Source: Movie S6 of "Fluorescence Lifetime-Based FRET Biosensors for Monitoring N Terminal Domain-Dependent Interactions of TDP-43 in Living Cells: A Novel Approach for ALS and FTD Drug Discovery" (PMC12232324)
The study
The authors build live-cell sensors of TDP-43 self-interaction, use them to screen approved drugs, and test compounds in cell and C. elegans models of TDP-43 disease.

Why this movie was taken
It is one of six example recordings of a swimming assay (control strain OW1603 or TDP-43 strain OW1601; untreated, DMSO or drug). Here the worms are OW1601, which express human TDP-43 in all neurons, grown from synchronised L1 larvae for 3 days, to about L4, on agar with 10 µM ketoconazole (an antifungal). They were washed, placed in M9 buffer over agar in a 12-well plate, and left 1 min before filming. Single greyscale view of many worms; no fluorescent marker is shown. Recordings are stated to last 30 s; this file has 298 frames, so about 0.1 s apart if it covers all of it (inferred). No clock or scale bar.

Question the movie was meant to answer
How do TDP-43 worms raised on ketoconazole move in liquid, as measured by body bends per 30 s?

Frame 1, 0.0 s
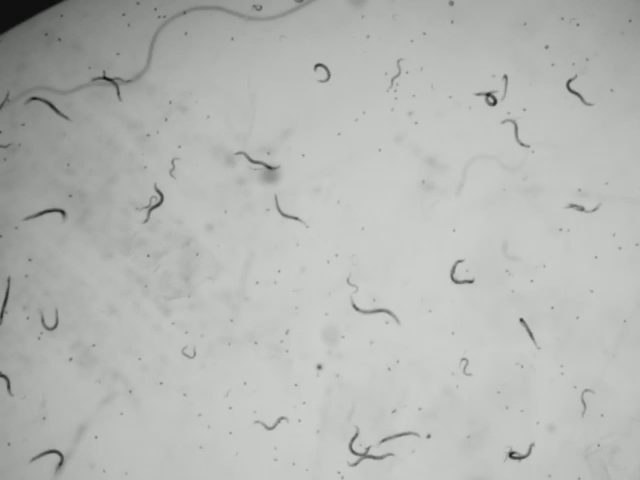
Each worm here is a small motor circuit being tested in liquid. In *C. elegans* generally, cholinergic motor neurons contract body-wall muscle on one side while GABAergic motor neurons relax the other, and stretch feedback helps pass the bend from head to tail. In water-like buffer this rhythm speeds up into alternating C-shaped bends, roughly one cycle per second in this study's own control-strain recordings, so bend rate reads out neuron and synapse function. These animals carry human TDP-43, an RNA-binding protein, in every neuron; in other work on this strain, swimming bends are fewer and worms coil (PMC10163325). The assay asks how they swim after growing on ketoconazole, though benefit can be judged only against untreated and DMSO worms.

At this instant the worms' muscles hold a mixture of shapes: several animals form the single U or C of a swimming stroke, others carry S-shaped or multiple bends, a few are nearly straight, and one is coiled into a loop. Body-wall muscle can therefore hold strong bends, but one frame cannot separate active strokes from fixed postures. Body size also varies widely, with thin, short worms beside thick ones, so growth was probably uneven despite synchronisation, which could itself affect bend rate.

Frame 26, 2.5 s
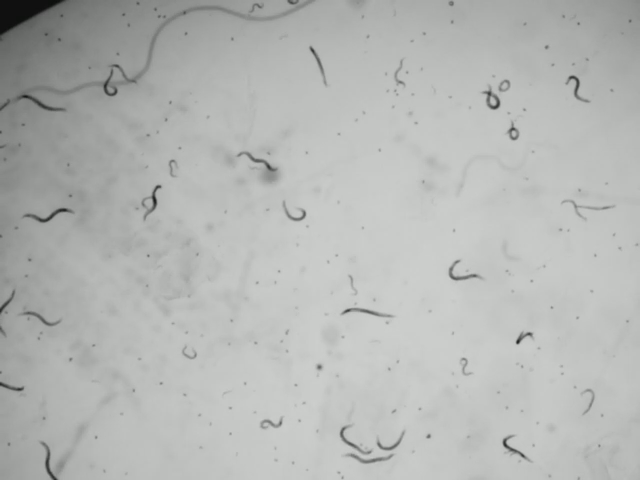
Motor output differs sharply between worms that share the same transgene. A few circuits run a true swimming rhythm: a large worm beside the long fibre bends one way, reverses into a U the other way, and repeats, so opposite muscle sides contract in turn. Another thick worm further down is slower: its hooked bend relaxes into a shallow S-wave over 2.5 s, closer to crawling than to swimming strokes.

Others fail to alternate. One C-shaped worm closes into a ring, holds it for roughly a second, then reopens without bending to the opposite side; another curls from an S into a loop and stays there. Sustained one-sided contraction, probably from delayed switching between excitation and inhibition, would cost body bends, though some coiling also occurs in normal worms. Several thin worms barely change their C or hook, so those are held postures rather than strokes. Their small size leaves poor growth as an alternative to TDP-43 toxicity.

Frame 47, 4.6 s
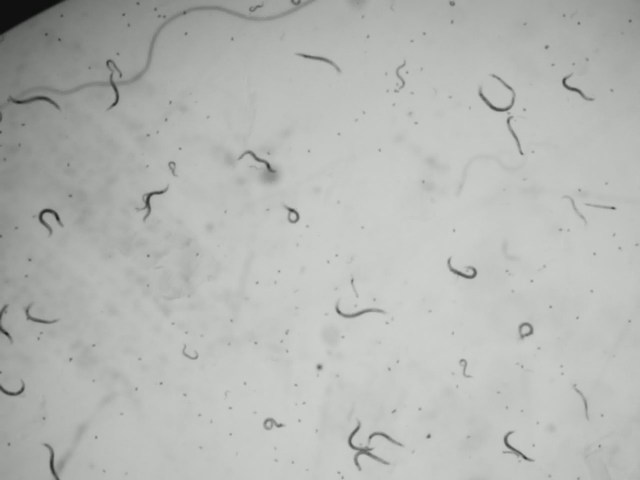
Coiling here is mostly a reversible motor state, not a permanently locked posture. Two tightly curled worms lying together open out, the lower one to nearly straight by about 3.6 s, and a worm looped against the fibre uncurls into an S. Their muscle can therefore relax. Meanwhile, a worm on the opposite side goes from an arch to a closed ring and stays there for the last 0.7 s or so, and a mid-field worm also holds a ring for over a second.

One thick worm builds a hook at one end that deepens and shifts toward mid-body until it forms an omega shape. This resembles the omega turn that normal worms use to reorient, so not every deep bend signals toxicity. Other circuits still alternate: a large central worm goes from U to arch and back to U. Time spent coiled probably lowers bend counts by interrupting this rhythm. Several thin worms still scarcely move.

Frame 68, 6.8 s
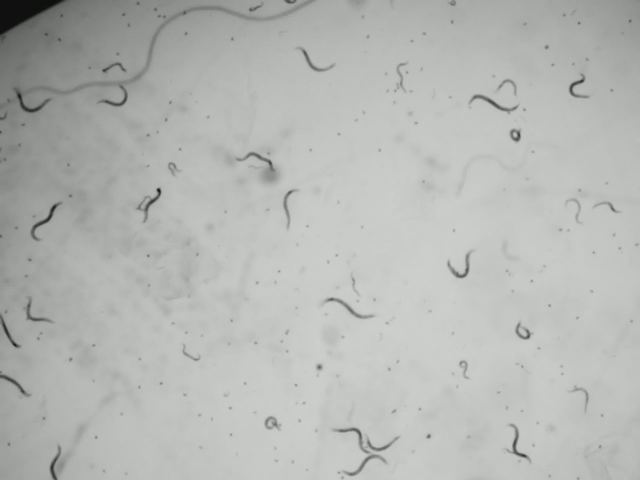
Individual circuits switch between swimming and coiling within about two seconds. The ringed mid-field worm opens by 5.1 s, then reverses its C between 6.1, 6.5 and 6.8 s, so its muscles and motor neurons can still alternate. Another worm does the opposite: nearly straight at 4.6 s, it hooks and closes into a tight ring by 6.1 s. A third uncurls to an S and recoils by 6.5 s, but at its other end and toward the opposite side, so overcontraction can strike either muscle side and is neither one-sided nor a fixed paralysis in this animal.

The large central worm keeps its rhythm, passing from U through S to arch and back to U in about 1.4 s, with no extra cycles between. That is a little slower than the roughly one cycle per second of control-strain worms filmed the same way. Its neighbour holds a hook, tightens it into a ring for about a second, then relaxes only to a U without reversing.

The large open ring separates into two worms, so not every ring is a coil. Several small worms remain nearly still.

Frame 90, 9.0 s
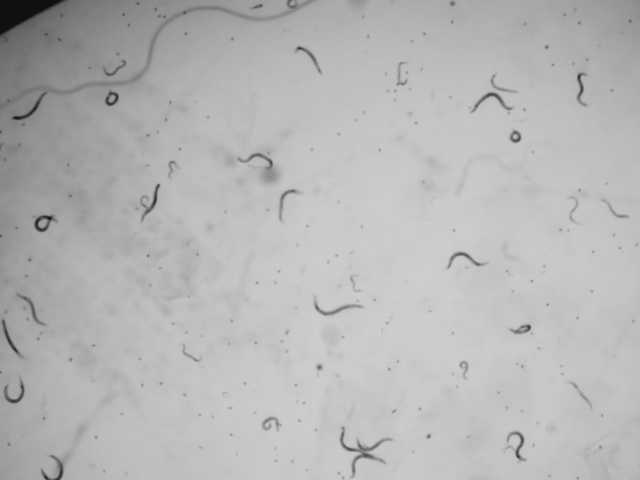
The slower neighbour of the central worm can alternate after all: its U passes through an S into an arch by about 7.9 s. The arch then lingers for roughly a second, suggesting delayed hand-over between opposing muscles.

The central worm's circuit keeps cycling, with arches near 7.1 and 8.5 s and Us near 7.7 and 9.0 s. Each bend starts at the end that leads its slow drift and travels smoothly to the other end, opposite to the movement, as in forward swimming. Its bends are therefore properly passed along the body; what is reduced is the rate, one cycle in about 1.4 s.

Coiling repeatedly interrupts other animals' rhythm. One ring opens through a U to nearly straight by 8.3 s, then curls from one end and recoils. A thick S-shaped worm closes by 7.9 s and stays coiled, the worm by the fibre becomes a ring, and a small ring never opens. This probably reflects poorly terminated contraction, but escape or turning behaviour remains possible.

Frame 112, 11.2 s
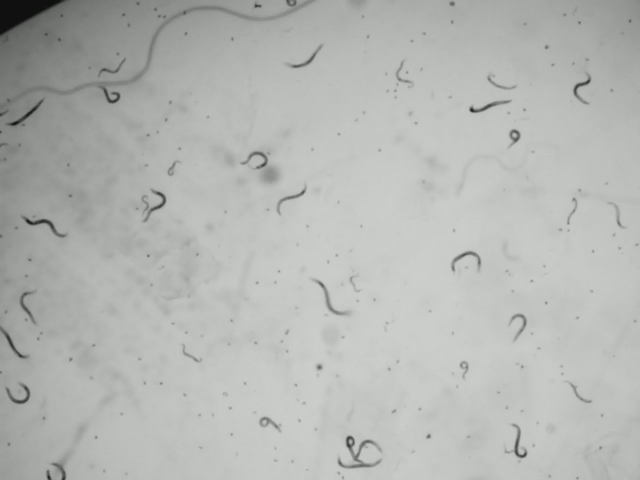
The dominant change is recovery from coiling, at different speeds in different worms. The looped worm at the left unwinds by 9.4 s, then takes nearly two more seconds to flatten into a shallow S, so its overbent segment relaxes slowly. Another coil, held until 9.7 s, becomes a C by 10.1 s, straightens, then hooks again. The ring by the fibre and the small ring previously described as never opening both loosen by 11.2 s. Inhibition of the contracted side probably recovers eventually, although coiling may also be voluntary turning.

The central worm repeats U, arch and U in about 1.5 s, supporting its regular slow rhythm. Its neighbour instead deepens an arch without reversing. A lower-left worm returns to a strong C after only a shallow opposite bend, suggesting asymmetric muscle drive; such weak reversals complicate bend counting. One thick worm again moves a hook toward mid-body, while several thin worms stay nearly still.

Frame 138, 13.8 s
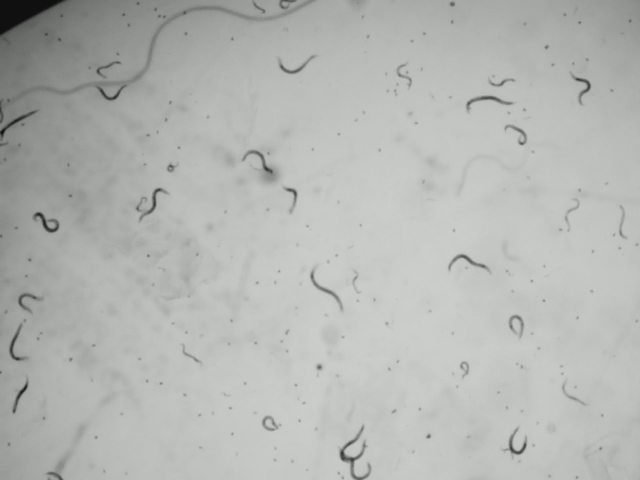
Coiling now looks recurrent rather than a single event in a given worm. The left-hand worm that took so long to flatten curls again from one end by 12.5 s and is tightly coiled by 12.9-13.4 s. One mid-right worm closes into a ring, opens to nearly straight at 12.9 s, then is a ring again by 13.8 s. The coil above it unwinds, then hooks at its other end. Their circuits probably release contraction but slip back into overbending instead of a regular stroke.

Another mid-field worm folds from an S into a U, then straightens roughly perpendicular to its former heading, as in a reorienting turn, so deep bending can be useful behaviour.

The central worm alternates arch, C and arch in 1.6-1.8 s, slightly slower than before. In its neighbour, one end bends to the opposite side from about 12 to 13.5 s, but that bend fades before mid-body, where the main arch persists for the whole 2.6 s. The rhythm there seems to start at one end and fail to pass along the body. A swimmer near the top still reverses its bend.

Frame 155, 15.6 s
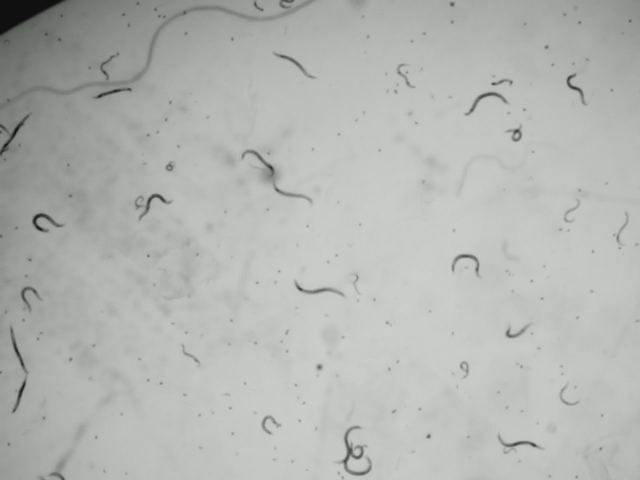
Excess bending now appears within a swimming stroke as well as in separate coils. The swimmer near the top deepens its U into an almost closed ring, holds it from about 14.7 to 14.9 s, then opens to nearly straight by 15.6 s. Contraction on that side probably outlasts its normal switch-off, lengthening the stroke.

A coil can also lead straight back into swimming: the mid-right ring opens by 14.1 s, passes through an S and ends bent to the opposite side. The worm above it does the reverse, winding tightly by 14.7 s and staying there.

The central worm goes smoothly from C at 14.1 s through S to an arch at 14.7-14.9 s, then flattens. These closely spaced steps strengthen the case for a genuinely slow rhythm. Its neighbour curls both ends inward, deepening the same arch without reversing, so its hand-over remains stalled. The lower-left worm again gives only a weak opposite bend, consistent with asymmetric drive.

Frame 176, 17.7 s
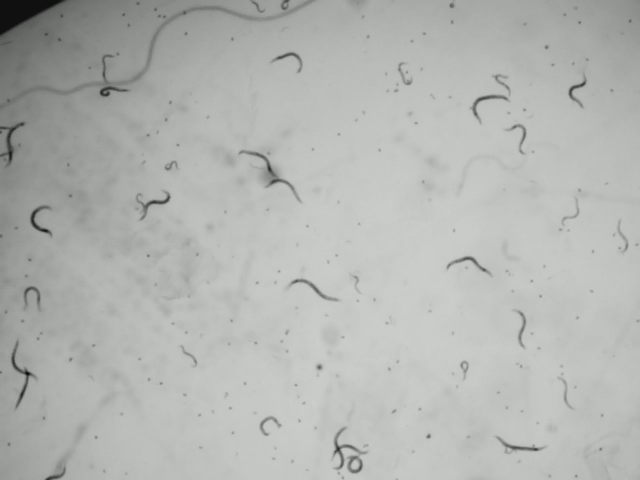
The left-hand worm changes its mode of movement. It had carried slow S-shaped bends shorter than its body, taking over three seconds per cycle, as in crawling. Now it opens its hook to nearly straight by 16.5 s and bends its whole body into a single C by 17.4 s, a swimming-like stroke. The bend returns to the same side, with little or no opposite stroke. The thinner worm below likewise makes only a weak counter-bend before folding into a narrow arch, again suggesting one-sided drive. The top swimmer does reverse, from U at 16.0 s to arch by 16.6-17.0 s, but keeps that bend to 17.7 s.

Coils still form and release. A mid-right worm closes by 16.6 s and opens by 17.4 s, the tight coil above it unwinds into a hook, and the fibre-side worm, fairly straight until 17.0 s, curls up one end.

The central worm repeats its sequence about every 1.5 s, its bends travelling opposite to its slight drift. Its neighbour eases its long-held arch to a shallow one while one end bends the other way, but mid-body does not reverse.

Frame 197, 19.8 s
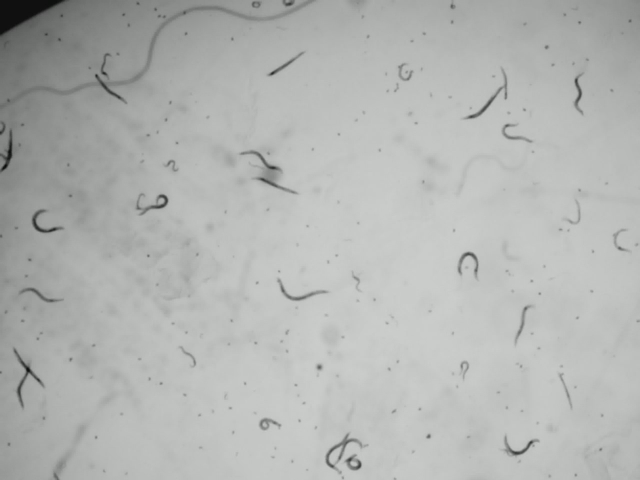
Swimming circuits here stall in two ways: held contraction, and a pause with little bending. The central worm's neighbour re-contracts the same side into a narrow arch by 18.8 s and holds it for a second. A lower-right worm similarly keeps a U from 18.4 s. The thick upper-right worm, by contrast, unbends from a C and stays almost straight from 18.8 s, with only one end flexing, so both muscle sides are probably weakly driven. Voluntary pausing could look the same.

The worm beside the dark smudge shows both states: it goes from arch to U to arch in about 1.1 s, then straightens and stops. Low bend counts could therefore reflect interrupted bouts as well as slow cycles.

The central worm cycles slightly faster, in about 1.2-1.3 s. The left-hand worm again returns to the same-side C, about two seconds after its last. Release can be quick: the fibre-side worm goes from ring to nearly straight in about 0.6 s, so its muscle can relax promptly once the drive ends.

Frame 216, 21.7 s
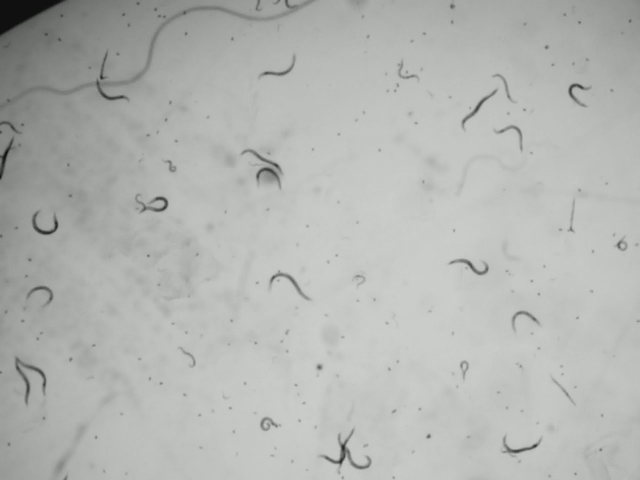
Several circuits here regain alternation, so stalls are often breaks between working bouts rather than lasting failure. The worm beside the dark smudge soon restarts: arch at 20.4 s, U at 21.1 s and strong arch at 21.7 s. The top swimmer, earlier holding its bends, now goes from U to arch and back to U in little over a second, and the central worm repeats its cycle in about 1.3 s.

The central worm's neighbour begins a slow, partial hand-over. Its narrow arch unbends from one end at 20.4 s, then an opposite curve deepens there while the old arch shallows. The result is an S by 21.1-21.7 s: one region has switched sides while the rest of the body keeps its old bend.

The left-hand worm again straightens and returns to the same-side C, strengthening the reading of one-sided drive. A far-right worm closes into a ring and stays there. A thin lower-right worm hooks and straightens within about 1.3 s, so small size alone does not prevent quick contraction and release.

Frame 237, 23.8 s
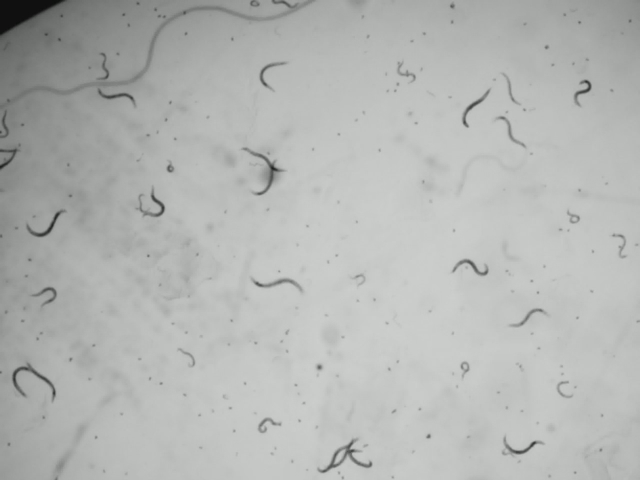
Most swimming circuits here are still cycling, and they differ mainly in whether both muscle sides get comparable drive. The top swimmer bends into a C by 22.8 s, reverses, though only shallowly, by 23.4 s and is a C again at 23.8 s, so its hand-over takes well under a second. The worm beside the dark smudge nearly closes its arch at 22.0 s, opens, re-arches by 23.4 s and has switched sides by 23.8 s. A mid-right worm also goes from arch to U in about 0.7 s. The central worm again repeats its arch after about 1.5 s.

The left-hand worm and the thinner one below keep returning to the same side, probably through asymmetric drive. A lower-right worm only varies the depth of one U.

The central worm's neighbour stays S-shaped: its hand-over goes no further than one end, and its old arch deepens again.

The far-right ring opens by about 23.4 s, while two thin, straight worms curl, one into a loop and the other into a C, so small animals also switch posture.

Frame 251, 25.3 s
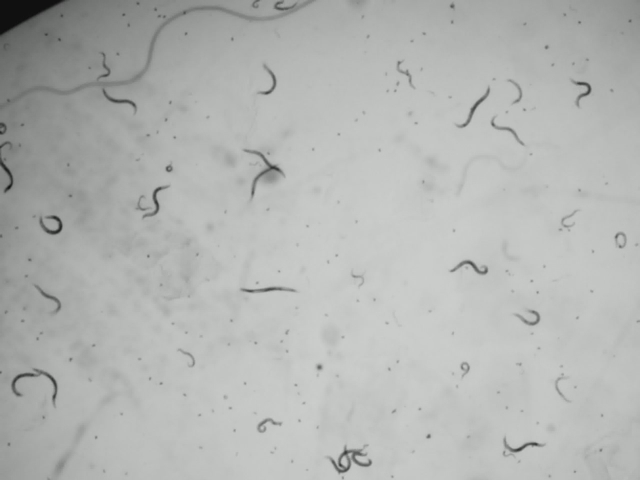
The left-hand worm now links one-sided swimming with coiling. Its main bend straightens by 24.3 s, then one end curls back toward that bend's side, hooks by 24.7 s and closes a ring by 25.3 s, with no full opposite stroke between. Coiling here may be an exaggerated stroke whose contraction is not switched off, probably through weak inhibition or delayed opposing excitation, though turning remains possible. A mid-right worm does reverse, from arch to U by 24.5 s, but then tightens into a hook, so successful hand-over does not prevent overbending.

Hand-over also varies within one animal: the top swimmer stays nearly straight from about 24.5 to 25.1 s before reversing, more slowly than its previous stroke. The fibre-side worm alternates within about 0.5 s, and the central worm goes from U to arch and flattens. Its neighbour stays S-shaped. A far-right thin worm closes into a ring while another small ring opens, so coiling is not confined to large worms.

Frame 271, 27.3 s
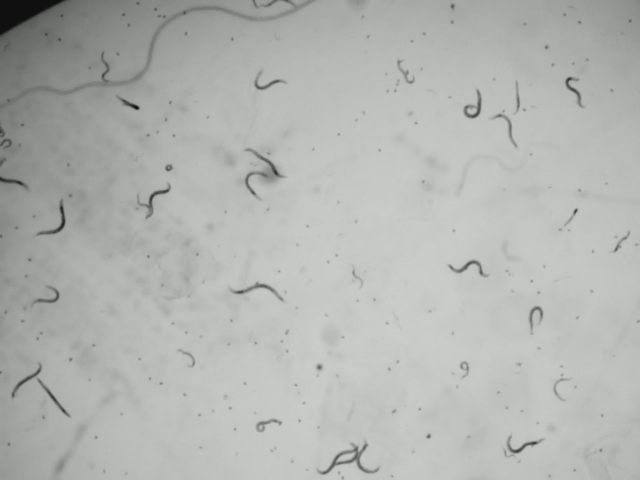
Coiling now looks like an overextended stroke in several swimmers, because rings open back into swimming bends. The left-hand worm holds its ring until about 26.0 s, unwinds within roughly 0.6 s, makes at most a slight opposite curve, then bends back to the same side by 27.3 s. The thinner worm below deepens its usual bend until its ends cross, stays looped from about 26.3 to 27.0 s, then reopens. Drive on the preferred side probably ends late, with weak opposing drive, although repeated turning could look similar.

The top swimmer does change sides by 26.3 s, but folds into a hairpin before easing to a U, so reversal and stroke termination can fail separately. The thick upper-right worm slowly curls one end into a loop.

The central worm starts a bend at one end, reaches a U at 26.3 s and an arch by 27.0 s, so its slow travelling wave is intact. The far-right ring opens by about 26.6 s, but another small ring persists.

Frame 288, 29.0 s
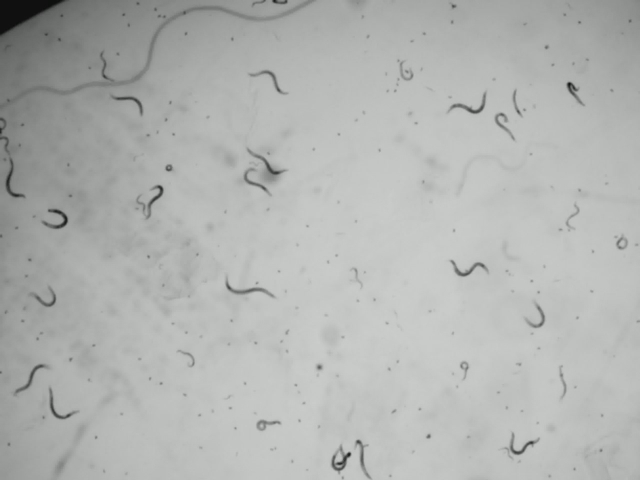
Near the end of the recording, one-sided drive persists in the two left-hand swimmers but takes different forms. The upper one straightens by 28.1 s with only a slight opposite curve at one end, then bends back to its preferred side and almost closes by 29.0 s. The thinner worm below unbends at one end while a new bend, on the same side, builds at the other. Its activity therefore shifts along the body, but opposing muscle is probably too weakly driven to produce a full counter-stroke.

Other circuits do alternate. The central worm goes from U to arch and back to U between 27.6 and 29.0 s, keeping its 1.4 s cycle. A mid-right worm reverses from narrow arch to C within about 0.8 s, then overbends almost into a ring.

The worm beside the smudge holds a ring for about half a second before reopening, whereas a far-right thin worm closes and two small looped worms stay put. Raised on ketoconazole, these animals still swim unevenly; whether the drug helped needs the control recordings.

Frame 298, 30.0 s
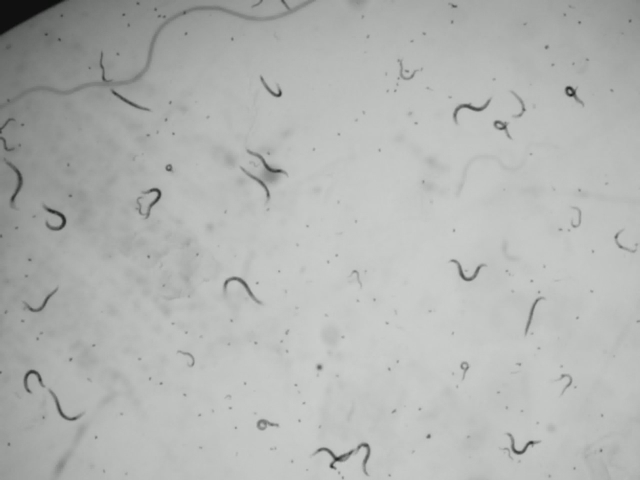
By the end of the recording, these worms' muscles can still relax and reverse, but individual circuits remain uneven. The upper left-hand swimmer closes its nearly complete bend into a ring by 29.2-29.3 s, holds it for about half a second, then reopens to the same-side C. Contraction again seems to outlast its stroke. The thinner worm below does make a shallow opposite curve as it flattens, but its next real bend builds from the far end on the preferred side, so opposing drive is probably weak rather than absent.

The central worm deepens its U by 29.3 s and reaches an arch by 30.0 s, fitting half of its 1.4 s cycle. A large worm at the left edge reverses faster, within about 0.5 s.

The far-right ring uncurls by 29.5 s and the bottom coil unwinds, while a thin upper-right worm closes a loop. Two small looped worms never move over this second, so poor growth or health could also lower the group's bend count.

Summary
In each worm, motor neurons drive body-wall muscle on alternate sides, and the bend travels along the body. Here the muscles could contract and relax, but the rhythm differed greatly between animals. The central worm passed regular head-to-tail waves, mostly 1.2-1.8 s per cycle, broken by nearly straight pauses at about 1.7-3 s and 25-26 s, and moved about 2.4 body lengths. Control-strain worms in this study cycle about once per second. Its neighbour alternated at one end, but from about 10 to 20 s these bends faded before the rear, which kept one side contracted, relaxing partly and tightening near 11.5, 15 and 19 s. It became S-shaped by 21.7 s; from about 23 s its bends crept along the body the other way. The left-hand worm changed at about 16 s from slow, crawling-like S-bends to whole-body C-bends, nearly all on one side. The thinner worm below bent to one side throughout. Coils formed and released repeatedly (rings at 9.0, 14.9, 25.8 and 29.5 s), and several opened back into swimming bends. Other worms paused and restarted, as beside the smudge at 19.2-21.7 s. A few small looped worms scarcely moved.

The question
Worms raised on ketoconazole swim actively but slowly and unevenly. Counting alternating changes in body curvature, the 20 animals that could be followed for at least half the recording made about 17 bends per 30 s on average (0 to 36; 95% interval 12-22). The central worm was among the fastest, with 36 bends in 18 cycles. The same count gives about 7 (4-10) in the DMSO TDP-43 recording and 11 (9-14) in the untreated one, against roughly 40-60 in most swimming DMSO control-strain worms. These example recordings therefore show more than twice the DMSO rate, still well below control. Each is one recording whose worms are not independent replicates, and overlapping worms were missed. Coiling did not fall in step: closed loops filled roughly a tenth of tracked time in all three TDP-43 recordings and were almost absent from controls. Any benefit here lies in more bends rather than fewer coils.

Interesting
1. Some worms bend persistently to one side (the thinner left-hand worm for 30 s, its larger neighbour from about 16 s). This could mean unequal dorsal and ventral drive. I am confident of the pattern and unsure of the cause. Track bend angle with dorsal and ventral identified, and image calcium in both muscle sides.

2. Slow rhythm and coiling may have different causes. In other work, impaired GABA transmission lowers swimming frequency (PMC7986531), whereas coiling in this strain resembles mutants with abnormal cholinergic signalling (PMC10163325). Bend number but not coil time differs here between drug and DMSO, which would fit that, though voluntary turning is also possible. My confidence is low. Measure coil duration and bend rate separately across replicates, then image or stimulate cholinergic and GABA neurons.

3. Body size varies despite synchronisation, but as much in the untreated and DMSO TDP-43 recordings, so the drug is an unlikely main cause. Length predicts bend count only weakly here, and some thin worms bend often. Transgene or handling remain possible. Measure length and stage with bend rate for each worm, with and without ketoconazole in both strains.

